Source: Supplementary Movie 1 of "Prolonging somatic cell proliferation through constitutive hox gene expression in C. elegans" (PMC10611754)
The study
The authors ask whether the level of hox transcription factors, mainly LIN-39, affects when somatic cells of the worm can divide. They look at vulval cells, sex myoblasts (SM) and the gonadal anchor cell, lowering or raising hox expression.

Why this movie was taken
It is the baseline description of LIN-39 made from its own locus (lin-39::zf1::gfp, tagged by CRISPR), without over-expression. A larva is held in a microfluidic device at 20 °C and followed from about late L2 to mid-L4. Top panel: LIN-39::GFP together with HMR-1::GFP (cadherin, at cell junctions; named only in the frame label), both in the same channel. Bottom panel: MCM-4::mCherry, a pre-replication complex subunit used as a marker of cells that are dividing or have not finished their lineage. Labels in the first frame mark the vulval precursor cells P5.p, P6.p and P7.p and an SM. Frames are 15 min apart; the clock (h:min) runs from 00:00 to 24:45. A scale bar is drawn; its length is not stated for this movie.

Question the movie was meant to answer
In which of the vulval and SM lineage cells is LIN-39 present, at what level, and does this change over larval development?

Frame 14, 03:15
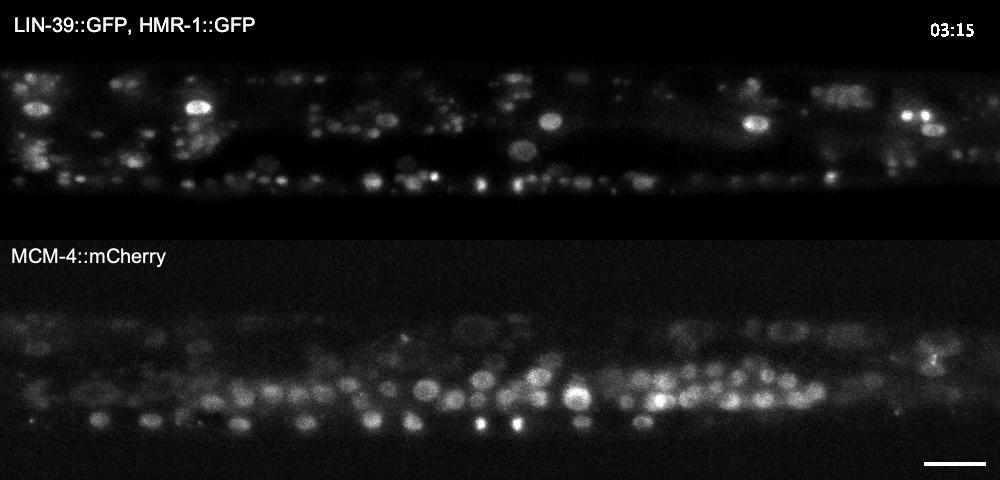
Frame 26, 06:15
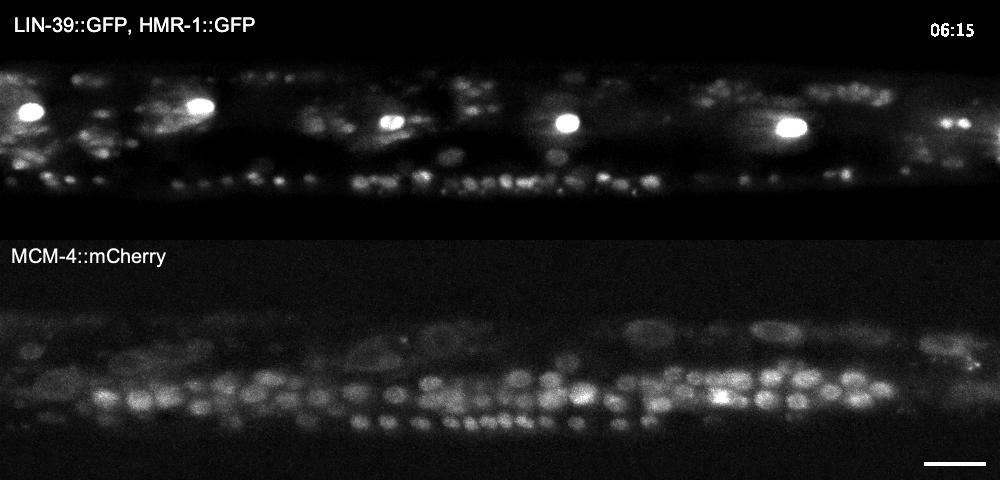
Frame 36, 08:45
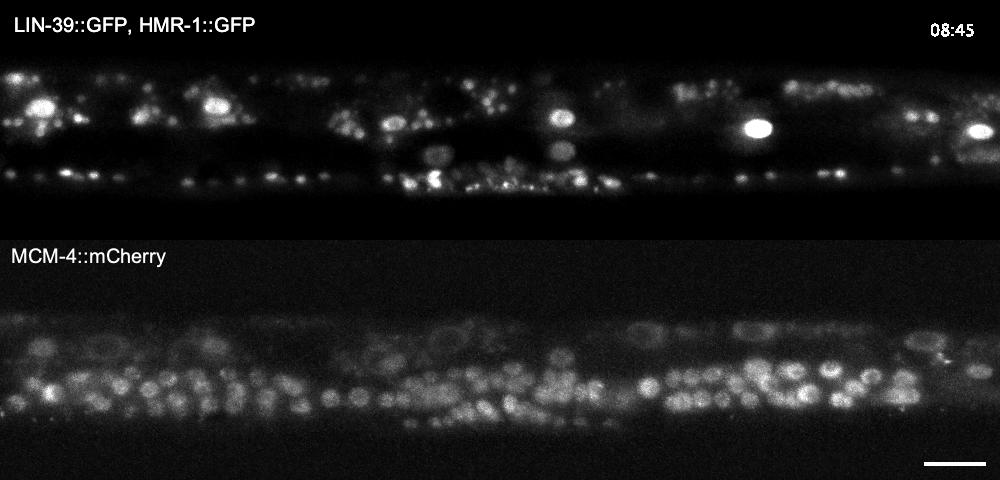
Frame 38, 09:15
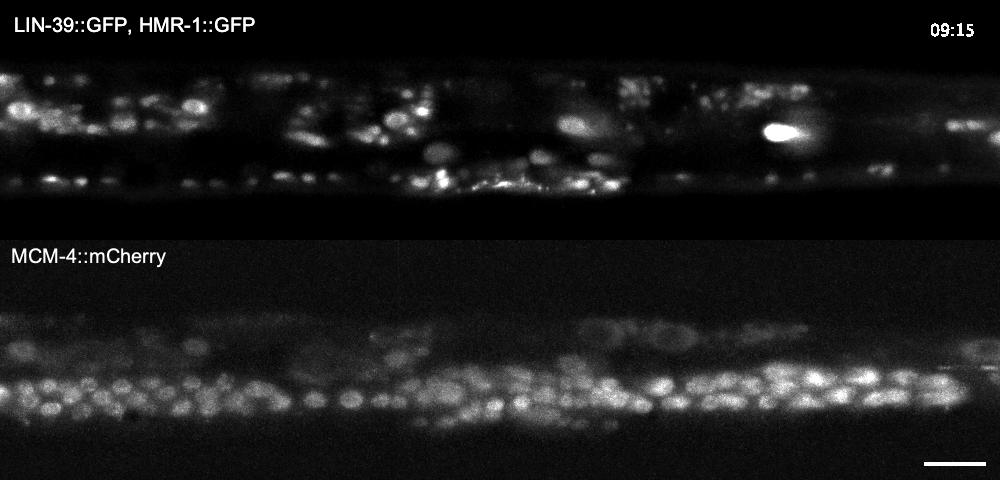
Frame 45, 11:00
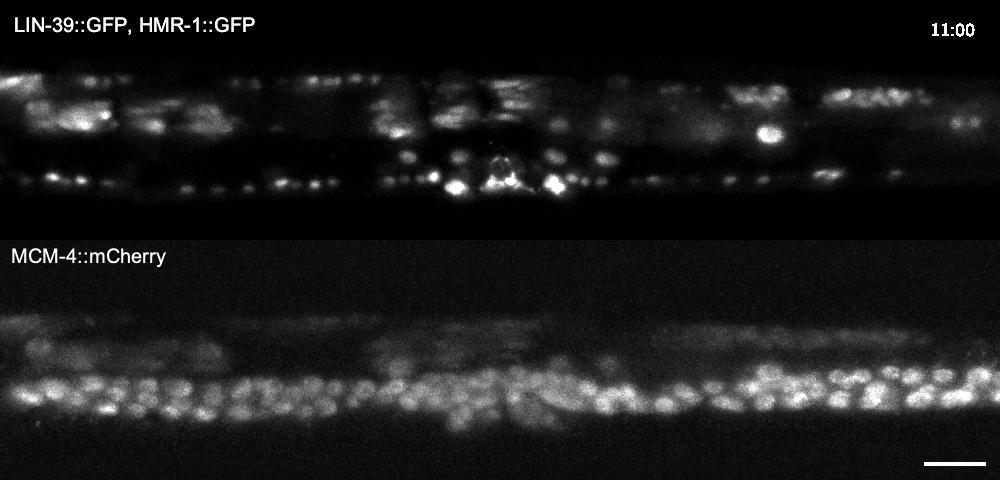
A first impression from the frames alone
Large dorsal nuclei show one transient nuclear GFP pulse with staggered loss. Frames: several evenly spaced large nuclei gain GFP from about 02:00, saturate the display around 05:30-07:45 and then dim at different times. Nuclei over and anterior to the vulva fade from about 08:45. One posterior to the vulva stays bright until 10:30-11:00 and is gone by 12:00. No second pulse is seen to 24:45. The signal is nuclear, so it is not junctional HMR-1, and gut granules are too small and scattered to explain it. The background gives no role for LIN-39 here. Inference: stage-gated LIN-39 in the gut, perhaps tied to the moult or to endoreplication, or an unlisted transgene. Timed loss of the zf1-tagged protein is another option if a ZIF-1 source is present.

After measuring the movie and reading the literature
Probable skin stem-like cells glow before dividing
In one worm, six nuclei that the first reader took for gut build up and lose a strong green signal during the third larval stage; two of the six were seen to divide, which fits skin seam cells rather than gut, and whether the signal is the LIN-39 protein is untested.

What is missing comes first. No seam marker, single-reporter time-lapse or strain list was available, so the source of the green signal is untested, and the one still-image comparison speaks against LIN-39. All data are from one worm with display-scaled brightness.

The glow itself is real. Six nuclei in a row along mid-body brighten from about frame 7-9, clip the display around frames 20-34 and fade at different times. Saturated pixels in that band rise from 24 to 1608 and return almost to zero while ventral cord neurons in the same channel hold steady. In three of six (b, c, d) the red MCM-4 label persists in the nucleus as green falls, so these did not leave focus.

The cells are probably not gut. Two of six nuclei were seen to divide: d is single at frame 41, a condensed pair at 42 and two nuclei by 43; e is single at 47 and a pair by 50. Gut nuclei do not divide at this age, whereas seam cells, the stem-like cells of the lateral skin, do so near the L3/L4 moult (established knowledge). The single row also fits seam cells, and so does the spacing if the unlabelled bar is 10 µm; at 20 µm the worm would be 42-47 µm wide (inference). Larger, ringed nuclei without green are better gut candidates. I looked for division in a, b and c and did not see it; f leaves the field. Their identity is inferred.

The two dividing cells disagree on timing. d loses nearly half its signal before it splits; e loses only about a fifth, in the last half hour. So removal before mitosis is seen clearly in one cell, and mechanism is open. MCM-4 rises before division, as expected, but while green is still maximal, so the two are not simply opposite. No comparable pulse appears in ten sampled frames from 55 to 100.

Only LIN-39 of the two labelled proteins should be nuclear. Yet Fig. 3A, the LIN-39 reporter alone in side sections, shows sex myoblasts and no brighter row; it is low resolution and may miss the plane. Fig. 1A is midline: uninformative on seam, but against gut. The row shows no midbody limit. An unlisted reporter is at least as likely as LIN-39.

Nothing I read in the text or supplements mentions the row. The nearest opened papers describe mab-5, not lin-39, in one seam lineage. This is a lead, not a result.

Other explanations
1. Gut nuclei with stage-gated LIN-39 (first reader): about 8-10%. For: large, among gut granules, 4 of 6 not seen to divide. Against: 2 of 6 divide; larger GFP-negative ringed nuclei; Fig. 1A Pn.pxx has round clear gut-like areas in DIC without matching GFP.
2. Another dividing lateral cell type: about 10%. No marker excludes it.
3. Seam cells, but GFP from an unlisted nuclear reporter or the HMR-1::GFP background: about 50%. For: no equivalent nuclei in Figs 1A or 3A. Against: no such reporter is named in the passages read; Fig. 1A is mid-sagittal and misses seam; Fig. 3A may miss the plane or be scaled.
4. Leaving focus: rejected for b, c, d; not testable in f.
5. Bleaching, saturation or display scaling as cause: rejected (steady ventral cord, staggered loss); clipping hides peaks.
6. Autofluorescent granules: rejected, smooth ovals coincide with MCM-4 nuclei.
7. Dilution by mitosis alone: against it, d nearly halves before it splits. For it, e falls only about 20% before splitting. Unresolved with 2 cells.
8. ZIF-1 degradation: the passages read put ZIF-1 on a heat-shock array in other strains. About 3%.

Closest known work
Nearest: PMC10611754 (source, opened): same reporter and movie; LIN-39 in dividing vulval and SM cells, fading after their last division. New: the same channel shows a pulse in six other nuclei, two seen dividing.
PMC5690688 (opened, Hox passages): mab-5 mRNA in the posterior V5 seam daughter after the first L2 division. Same idea (Hox in seam at a stage); different gene, stage and cell number.
PMC4528312 (opened, lin-39 passages): Wnt targets in seam and VPCs; predicts mab-5 in V5.p and lin-39 in VPCs, no lin-39 seam pulse in those passages.
PMC4051164 (opened, intestine passages only): lin-39 regulation in ventral hypodermis; no lin-39 in gut there.
PMC5291519 (not opened, abstract opening): mcm-4 promoter reports cell-cycle entry, so an MCM-4 rise before division is expected.
PMC4215990 (not opened, abstract opening): endoreduplicating gut cells.

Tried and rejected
Focus loss (b, c, d keep mCherry). Global brightness or bleaching. Gut endoreplication, my working idea after a check, dropped when d and e split. A strict MCM-4/GFP anti-phase: not kept, because MCM-4 already rises in frames 25-36 while GFP is at its maximum (a 18 to 40, b 21 to 35, d 31 to 43), and in e the mCherry is contaminated by germ line. Other movies as controls: wrong transgenes. Gonad length for scale: the threshold returned 98-975 and failed. Division of a, b, c: searched, not resolved. Searches for lin-39 in gut and seam: no description found.

